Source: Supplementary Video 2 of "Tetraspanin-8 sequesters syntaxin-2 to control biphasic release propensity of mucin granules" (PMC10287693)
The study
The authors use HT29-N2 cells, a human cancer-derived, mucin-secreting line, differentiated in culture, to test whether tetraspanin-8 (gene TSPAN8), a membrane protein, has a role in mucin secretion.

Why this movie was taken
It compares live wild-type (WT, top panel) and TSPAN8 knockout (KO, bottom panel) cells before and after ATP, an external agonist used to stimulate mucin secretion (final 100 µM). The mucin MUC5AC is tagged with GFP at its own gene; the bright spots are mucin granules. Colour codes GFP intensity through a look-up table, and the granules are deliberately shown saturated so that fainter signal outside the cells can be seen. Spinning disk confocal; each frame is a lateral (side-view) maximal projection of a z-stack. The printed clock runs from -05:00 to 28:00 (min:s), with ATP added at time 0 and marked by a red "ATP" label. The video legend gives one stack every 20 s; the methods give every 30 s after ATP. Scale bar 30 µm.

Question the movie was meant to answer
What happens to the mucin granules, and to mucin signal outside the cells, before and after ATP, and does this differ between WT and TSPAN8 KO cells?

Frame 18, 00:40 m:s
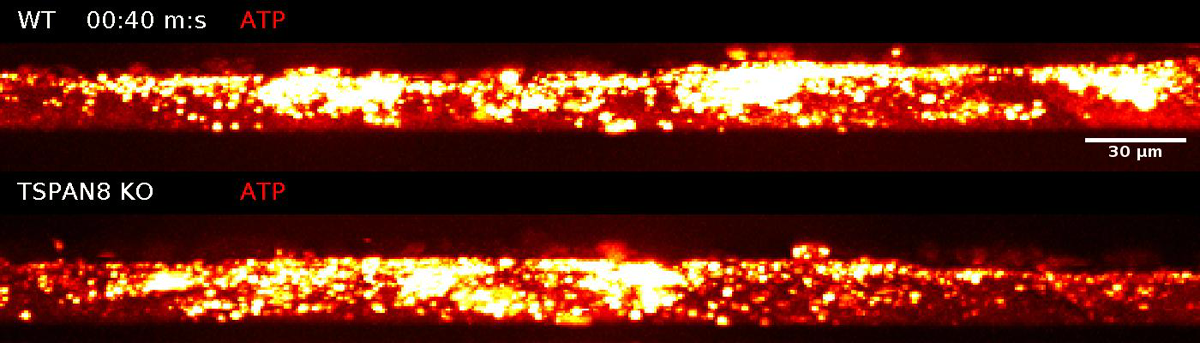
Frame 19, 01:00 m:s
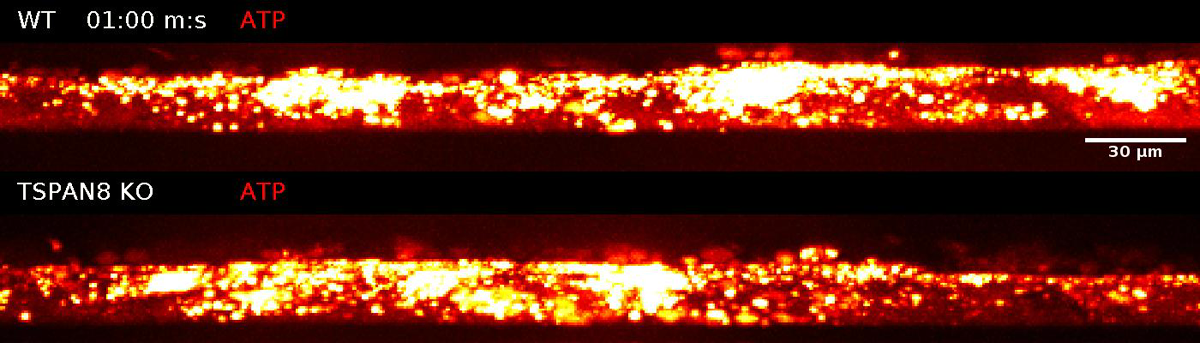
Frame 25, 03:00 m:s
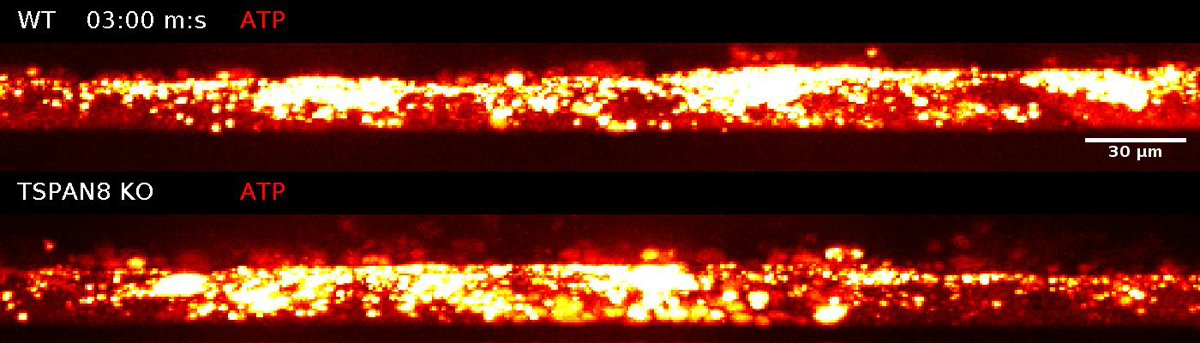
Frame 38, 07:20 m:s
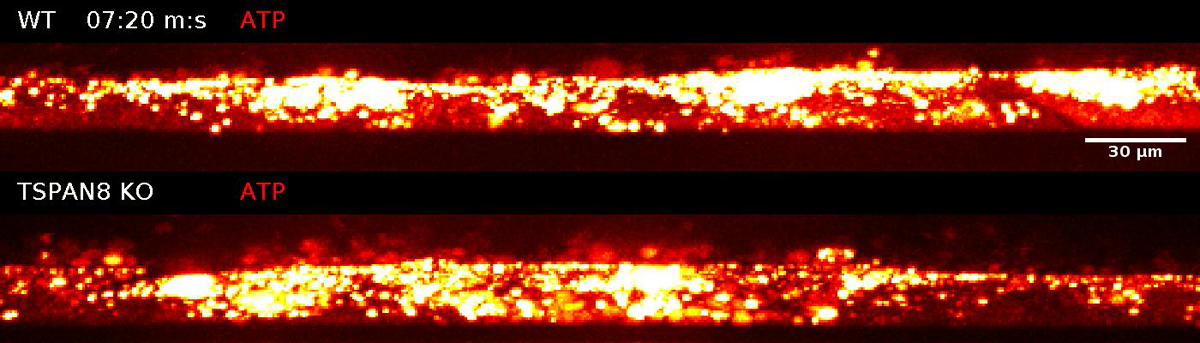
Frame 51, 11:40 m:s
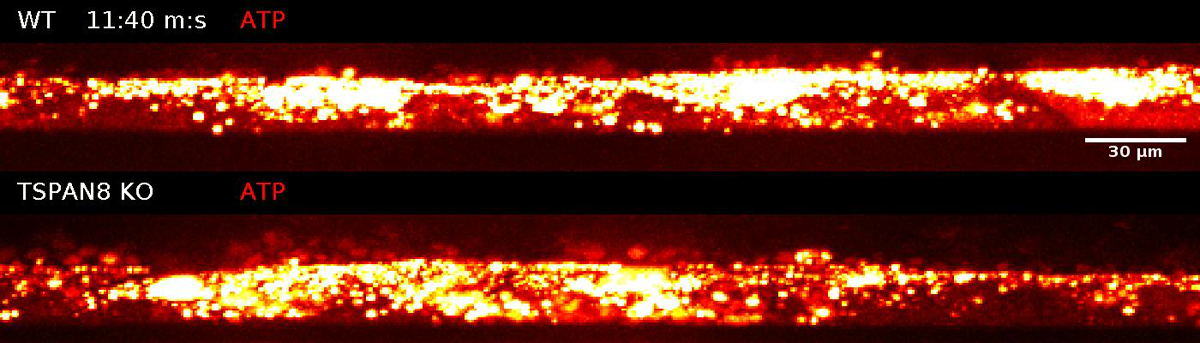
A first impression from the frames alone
Large bright MUC5AC bodies form abruptly inside KO cells or between them after ATP. Seen: within 20-40 s of ATP, scattered granules give way to a compact body roughly 15 µm long, and a second dense region brightens. The first stays nearly in place for more than 15 minutes. WT shows only small versions. Known: GFP brightens when an acidic granule lumen is neutralised, and mucin swells on release. Inference: this could be granule-granule (compound) fusion, or secretion into enclosed pockets. Either would mean KO alters where or how granules fuse, beyond how much mucin escapes.

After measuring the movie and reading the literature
Clustered mucin abruptly becomes large bright bodies
Within about a minute of ATP, clusters of stored mucin granules in the one available knockout field brightened into large bodies, one of them smooth and lasting over 15 minutes, but smaller or weaker bodies also formed in both ATP-treated fields that have tetraspanin-8, so the movies do not show that losing the protein causes them.

No replicate KO field, rescue or membrane marker is available, so neither a knockout effect nor a fusion mechanism can be tested here. What can be tested is whether the bright bodies are real, and they are.

Between 00:20 and 00:40 after ATP, a cluster of granules near the left end of the KO layer becomes a compact bright body just under the apical surface, and a broad region further right brightens too. The left body is still present at 17:20. By one rule applied to every panel, the KO side view has 10 brightening sites, 6 of them strong; WT has 3 and none strong, and those 3 lie within the range of chance late rises. Movie 1 has 5 and 2 with ATP, and none without. The size is uncertain: 13-19 µm by the printed bar, but about 8-10 µm if the pixel size in Methods holds.

Are these merged mucin or merely crowded granules? The answer differs between the two bodies seen from above. Body 1, once no longer saturated, is about three times smoother than any comparably bright patch in the same frames. Body 2 is not: when saturation fades it is as granular as its surroundings. One of two therefore supports a continuous mucin-filled space. Fusion of clustered granules, with each other or into a closed pocket, is the likeliest reading. Swelling in an injured cell remains a serious rival. Tubulin release argues against widespread lysis but would miss a few cells.

The knockout claim fares worse. The top-view KO movie is the same recording as the side view, so there is one KO field. WT cells in this very movie also form small filled masses inside the layer after ATP, and the paper's Fig. 2h prints such a mass without comment. In Movie 1, in cells with no stated knockout, one body brightens and becomes smoother after ATP, though it is partly saturated. The KO field shows more and larger bodies; one field per genotype cannot say why.

Compound exocytosis of mucin granules is known in goblet cells. What may be left as new is retention of a smooth MUC5AC body in a living layer, seen once. For the source paper the practical point is that its count treats vanished spots as released granules, so merged granules would be included (inference). Its KO field also dims and recovers late, background included.

Blind counting in replicate WT, KO and rescue fields, with an impermeant dye and a membrane marker, would decide both questions.

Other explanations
1. Swelling or neutralisation of packed granules in an injured or ATP-permeabilised cell without granule-granule fusion, about 28%. For: whole clusters switch within a frame or so; Methods give 0.2 ml of 100 mM ATP into 1.8 ml, which works out at 10 mM rather than 100 µM (probably a misprint). Against: secreted tubulin averaged about 1-2% and did not rise with ATP (Supplementary Fig. 3f), though a few damaged cells would not show in that average.
2. Separate granules lying in line or gathering, about 12%. For: KO body 2 is granular once unsaturated. Against: KO body 1.
3. Saturation, drift or focus alone, about 5%. Against: local rises above the null in two projections; 0 sites in the unstimulated panel.
The WT/KO contrast itself is best explained, for now, by field-to-field variation in cells with dense granule clusters. For: ATP-linked bodies in WT at f19-38, in printed Fig. 2h, and in Movie 1, where the right-hand body rises from mean 80 to 220 and texture falls from 0.42 to 0.11-0.17, though 20-36% saturated.

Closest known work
Nearest, PMC12866826 (opened in part): compound exocytosis of mucin granules in colonic goblet cells. Same: agonist-driven fusion and emptying of many granules. Differs: mouse colon, Muc2, DR5/Best2, no tetraspanin. Left as new: only the possible retention of a smooth MUC5AC body for over 15 minutes in live HT29-N2 cells, seen in one KO body.
PMC9622911 (opened in part): syntaxin-2 as inhibitory SNARE in beta cells; cites syntaxin-3 in compound fusion. Mechanistic lead only.
PMC3776272 (opened in part): says compound exocytosis is not well described in airway secretory cells.
PMC6167051 (opened in part): ATP-stimulated MUC5AC in HT29-18N2; no such bodies in passages read.
PMC5681557 (not opened, abstract only): granule-granule fusion in mast cells.
PMC10287693 is the source.

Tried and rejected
Matching individual bodies between Movies 2 and 3 by lateral profile failed: mismatched genotypes scored as high (0.87) as KO-KO (0.81).
The first texture control used fixed, mostly dark discs and overstated the contrast (values near 2); replaced by same-frame discs of comparable brightness.
Movie 1 bright area was recomputed without label text: 53.5 to 105.3 µm² from f17 to f18, unstimulated 59.9 to 62.8. Against a clean control, the largest unstimulated patch also grows late, 22 to 57 µm² by f90, with little change in total area.
Bright-patch area in Movie 3 WT did not grow after ATP.
A search for TSPAN8 with mucin granule fusion found only the source paper as a direct match.

